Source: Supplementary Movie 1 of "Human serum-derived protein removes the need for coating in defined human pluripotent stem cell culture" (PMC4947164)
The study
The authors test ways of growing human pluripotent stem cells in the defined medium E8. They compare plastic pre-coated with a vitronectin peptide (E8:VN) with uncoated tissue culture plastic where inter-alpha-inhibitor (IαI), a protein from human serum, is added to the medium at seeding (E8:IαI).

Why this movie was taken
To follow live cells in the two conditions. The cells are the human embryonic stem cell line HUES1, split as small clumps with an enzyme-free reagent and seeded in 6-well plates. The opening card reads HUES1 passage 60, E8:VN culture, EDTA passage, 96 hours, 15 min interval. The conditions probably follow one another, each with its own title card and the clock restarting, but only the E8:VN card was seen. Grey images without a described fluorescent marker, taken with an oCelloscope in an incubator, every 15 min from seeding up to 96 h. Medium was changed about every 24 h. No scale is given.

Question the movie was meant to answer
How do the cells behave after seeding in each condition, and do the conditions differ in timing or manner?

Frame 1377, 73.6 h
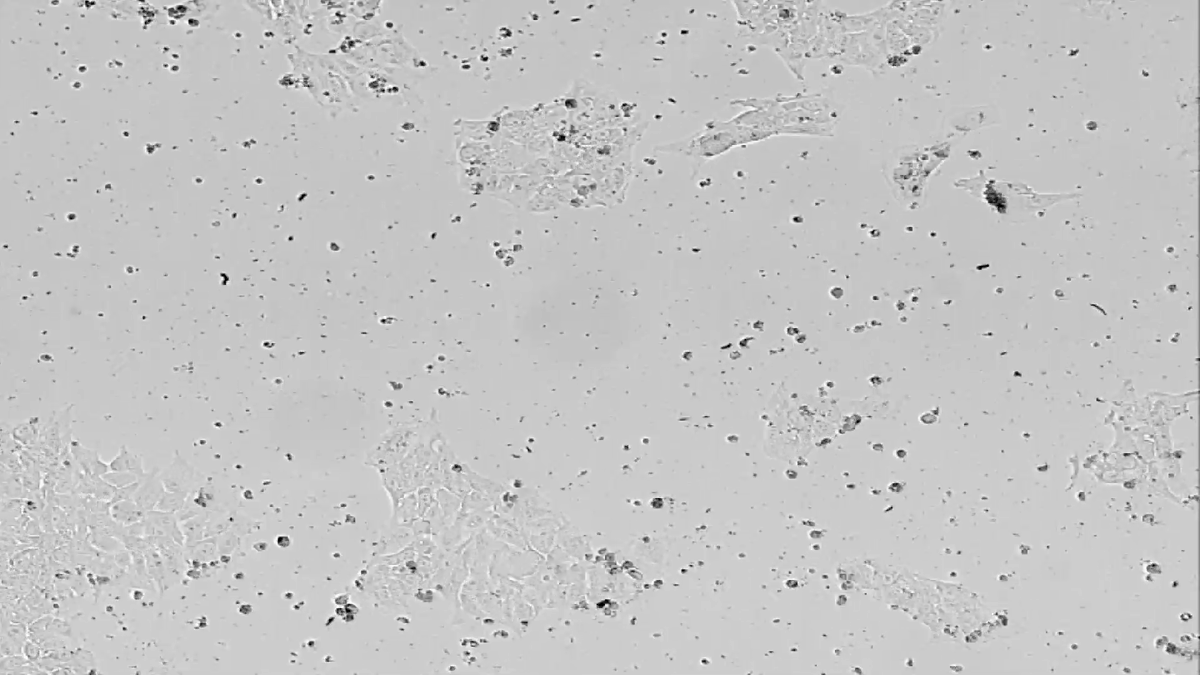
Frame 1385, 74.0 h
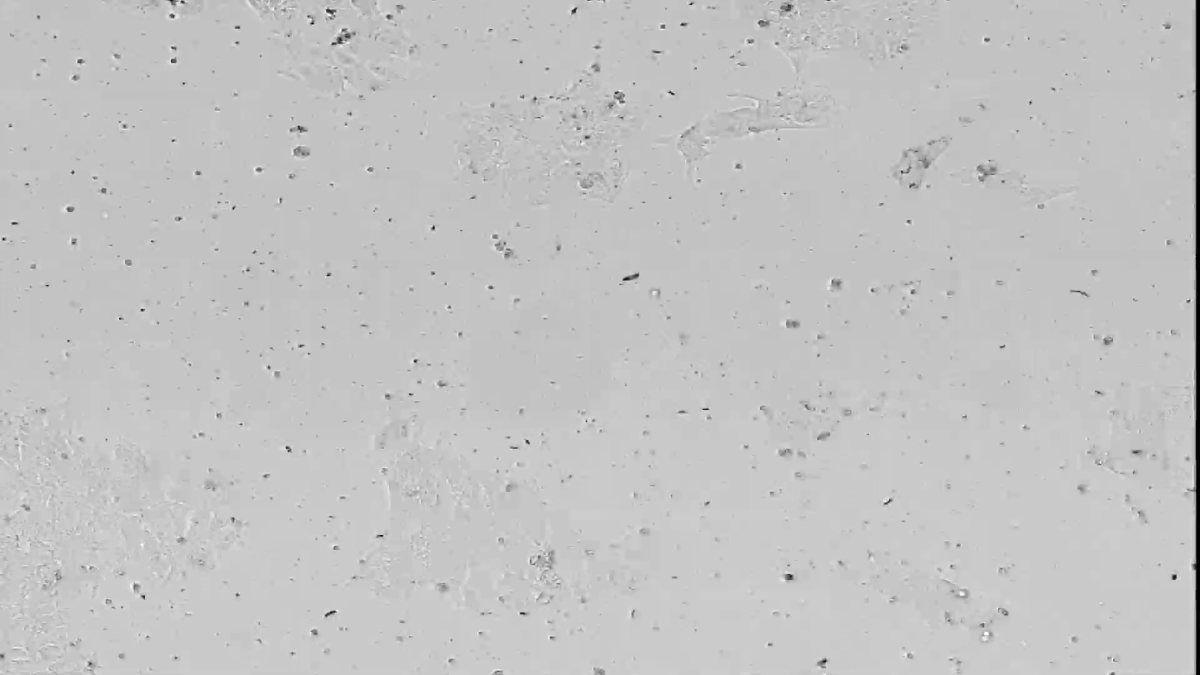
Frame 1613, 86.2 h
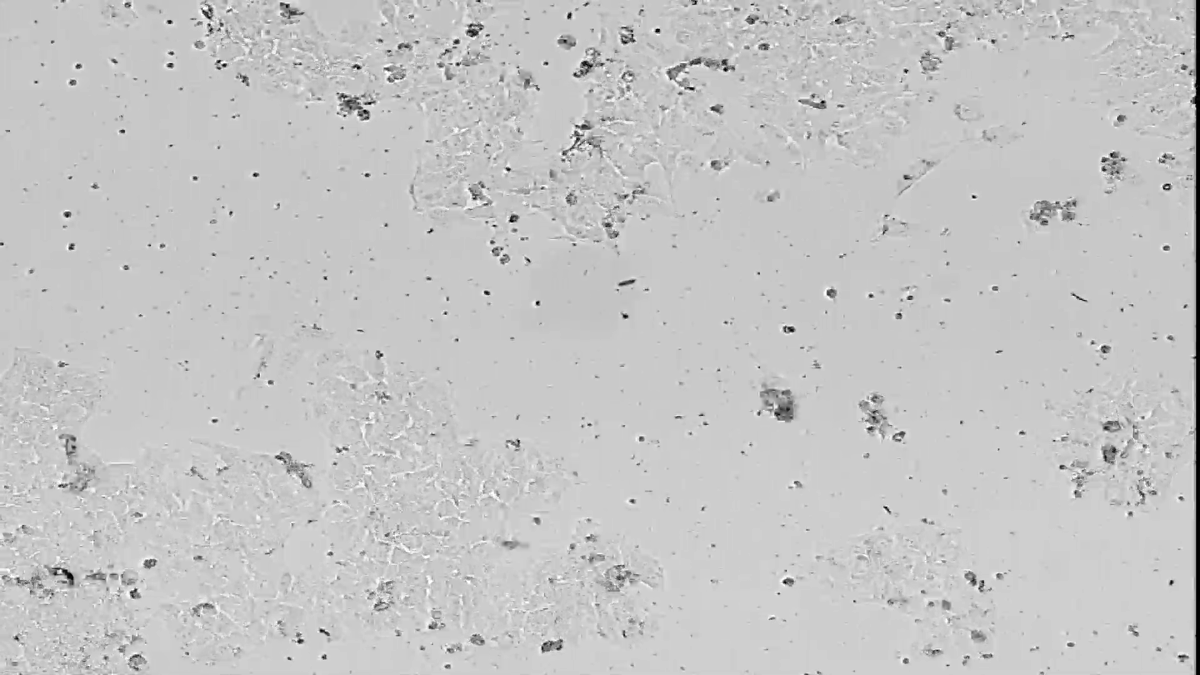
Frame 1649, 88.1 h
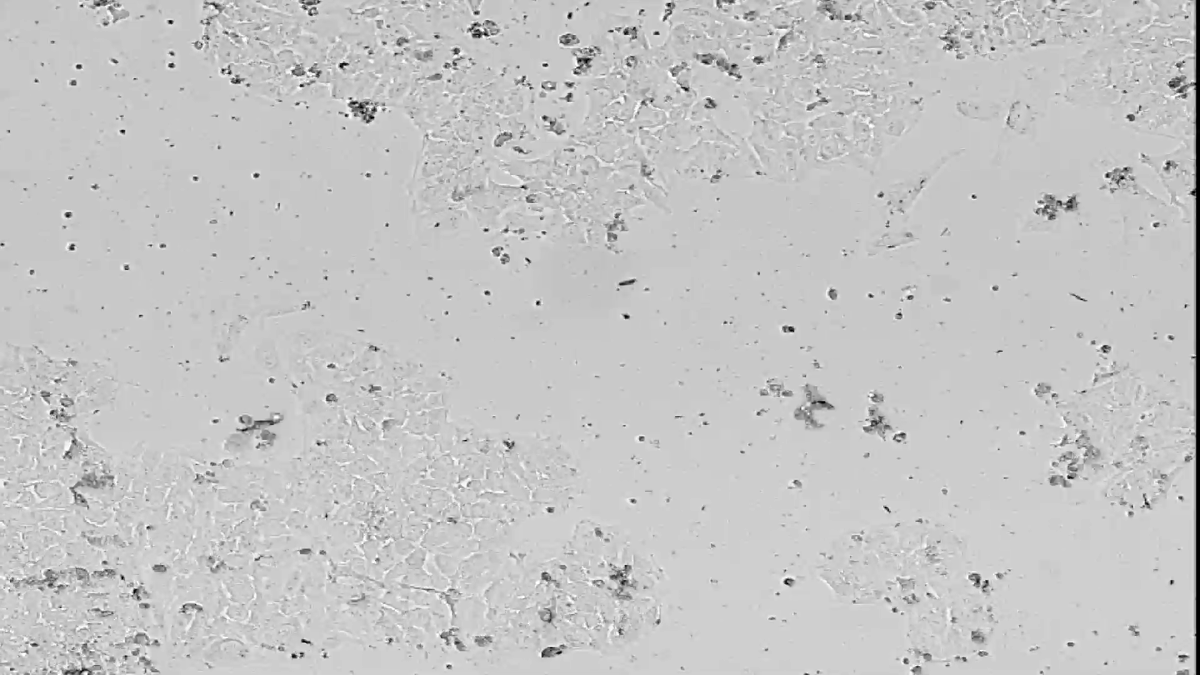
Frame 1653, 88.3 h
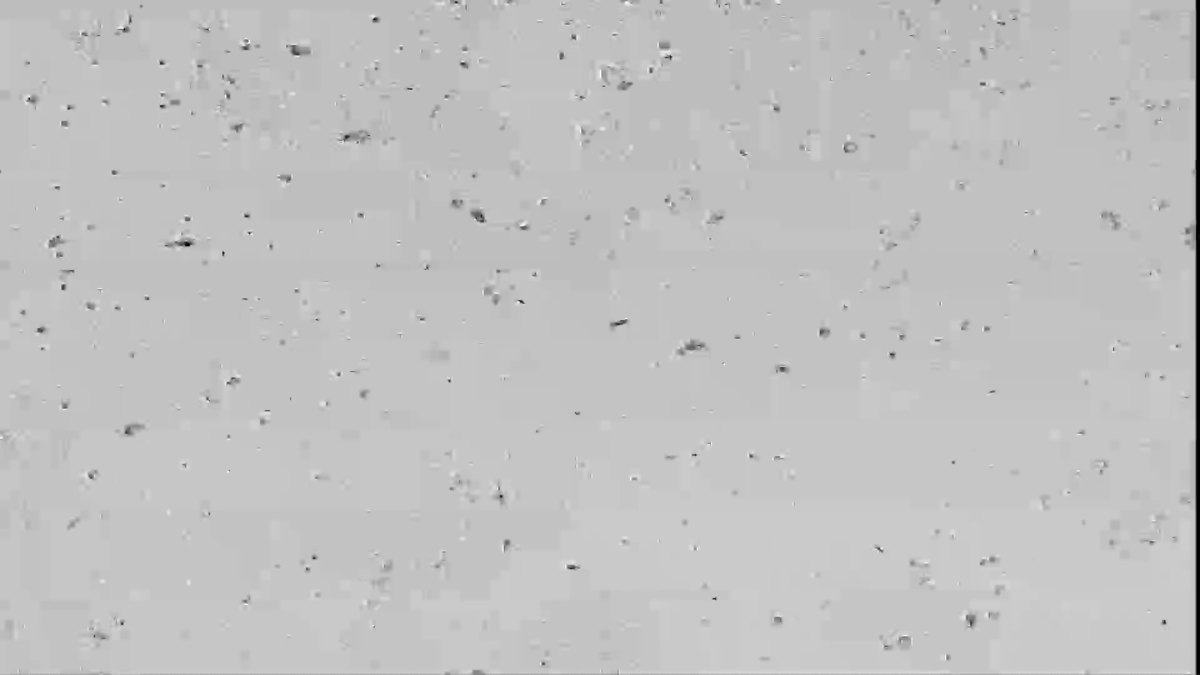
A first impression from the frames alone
Smooth-edged holes open in separate IαI sheets at about the same time, then close. Seen: the upper sheet is nearly continuous at 76.8 h. At 79.5 h it holds a sharp-edged, lens-like slit with bright straight borders. In the same image a smooth arched bay cuts into the lower central sheet, which the notes do not mention. By 82.3 h both sites are largely covered. Known: human pluripotent colonies carry contractile actin bundles at their edges, and epithelial gaps can be held open or closed by a rim cable. Inference: near-coincidence in unconnected sheets could mean a shared trigger, such as ageing medium, a temperature or pH step, or a density threshold, rather than independent local cell loss. With only two sheets, coincidence by chance is possible.

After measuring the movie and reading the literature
Holes open one after another in stem-cell sheets
In one film of human embryonic stem cells grown with a serum protein, five smooth-edged openings appeared at staggered times over about half a day, not together, and their cause is untested.

The holes are real, but they do not open together, one of the two named sites does not close in the stated window, and their mechanism is untested.

In the IαI half of the film, colonies spread into thin, mobile sheets. From about two days after seeding, smooth-edged bare patches appear in them. Apart from the jumps at feeding the field is steady, and dark specks stay in place as the sheet moves past them.

Five openings were timed in this one field, at about 50, 50.6, 55, 58.5 and 61.5 h. The first lower hole had closed before the named upper hole opened. The upper hole opens beside a group of cells that darken and contract. The lower bay had a shallow notch; the sheet behind it thins, an opening spanned by one strand appears, and the bay forms when the strand goes. The last is a gap trapped between converging sheets. The named pair starts about 3.5 h apart. Two earlier openings follow a medium change by about 2 h, but one of those sites was open before it. A shared trigger is therefore not supported, although five events could not exclude weak clustering. At 82.3 h on the label the upper site is still partly bare.

Contractile tearing is a plausible cause, not a demonstrated one. If rims recoil, nearby cells should move outward as a hole opens. Outward motion was above the control mean at four of five sites, but beyond 95% of controls at only one, at none after correction, and reversed at the trapped gap. Thinning and strand loss were seen once; a contracting cell group stood beside one hole. No actin, myosin or inhibitor data exist.

The two halves of the film differ: at 60-72 h enclosed bare area was 2.8-3.8% of sheet with IαI and 0.06-0.2% on vitronectin across three thresholds. But this is one field each, the contrast is weaker earlier, late detections are as many on vitronectin, and the IαI single-cell film shows 0.02% and only merging gaps later. No effect of the coating can be claimed.

The parts of the paper read, Figures 1-5 and the supplement do not report holes. Spontaneous contractile holes are known in smooth-muscle sheets and modelled for MDCK layers. What remains is a familiar behaviour in a new setting, worth a replicated comparison and little more.

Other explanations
1) Shared trigger (feeding, pH, temperature, density): about 8%. Against: starts at about 50, 50.6, 55, 58.5 and 61.5 h, one hole closed before the next opened. For: two start within about 1 h of each other, about 1.5-2.5 h after the feed at frame 1383; but the top site had been open before the feed. Five events cannot exclude weak clustering.
2) Cell death or extrusion: sole cause about 15%, contributor about 35%. For: the dark group at the upper hole (1 of 5), and dark cells near the first lower hole. Against: no cell seen lost at the lower bay's opening point.
3) Trapped gap between merging lobes: right upper gap (1 of 5), part of the lower bay, and Movie 2 late gaps. Overall about 25% as main cause.
4) Focus, drift or compression artefact: under 5% for 1399-1580; substantial for automatic detections after 1654.

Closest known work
PMC10008632 (opened passages), nearest: smooth-muscle sheets spontaneously form holes by contractile force, with strained cells across early holes; edges recoil; blebbistatin slows detachment. Same: abrupt hole, thinned cells. Differs: multilayered muscle cells, holes lead to clusters; here hESC sheets refill, and recoil is not shown.
PMC13469578 (opened passages): model of spontaneous holes that close or persist, favoured by low substrate friction; summarises MDCK holes on soft gels (Sonam et al. 2023, PMC7614076: tried, not available). Same: epithelial holes that close or persist. Differs: model/MDCK, confluent layer.
PMC6802214 (abstract only): actin ring and large adhesions at human pluripotent colony edges; no internal holes in the abstract.
PMC5428320 (abstract only): treated hiPSC colonies lose central cells and dividing cells fill the spaces; induced, not spontaneous.
PMC4110749 (abstract opening only): hESC time-lapse, death and movement.
Left as new: only the setting (untreated HUES1 sheets with IαI, one field). The literature search was short.

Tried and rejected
Synchrony: rejected. Link to feeding: two starts follow a feed, but one site was open before it; not supported. Rim recoil by optical flow: 1 of 5 below 5%, not significant after correction, one site reversed (a check stopped before its last two sites, finished in 46). Threshold change: the IαI-VN contrast survives at 60-72 h and is smaller at 48-60 h (0.0044 v 0.0023 at the lowest threshold). First detector run gave no output. The fixed windows of a check are crude: the 'bare control' window fell to about 0.6-0.7 after 1489, and the lower-hole window did not follow the 1408-1429 hole. VN also gains detections late (11 new tracks at 81-96 h, against 12 in IαI), so any difference is confined to earlier times; late counts are unreliable.

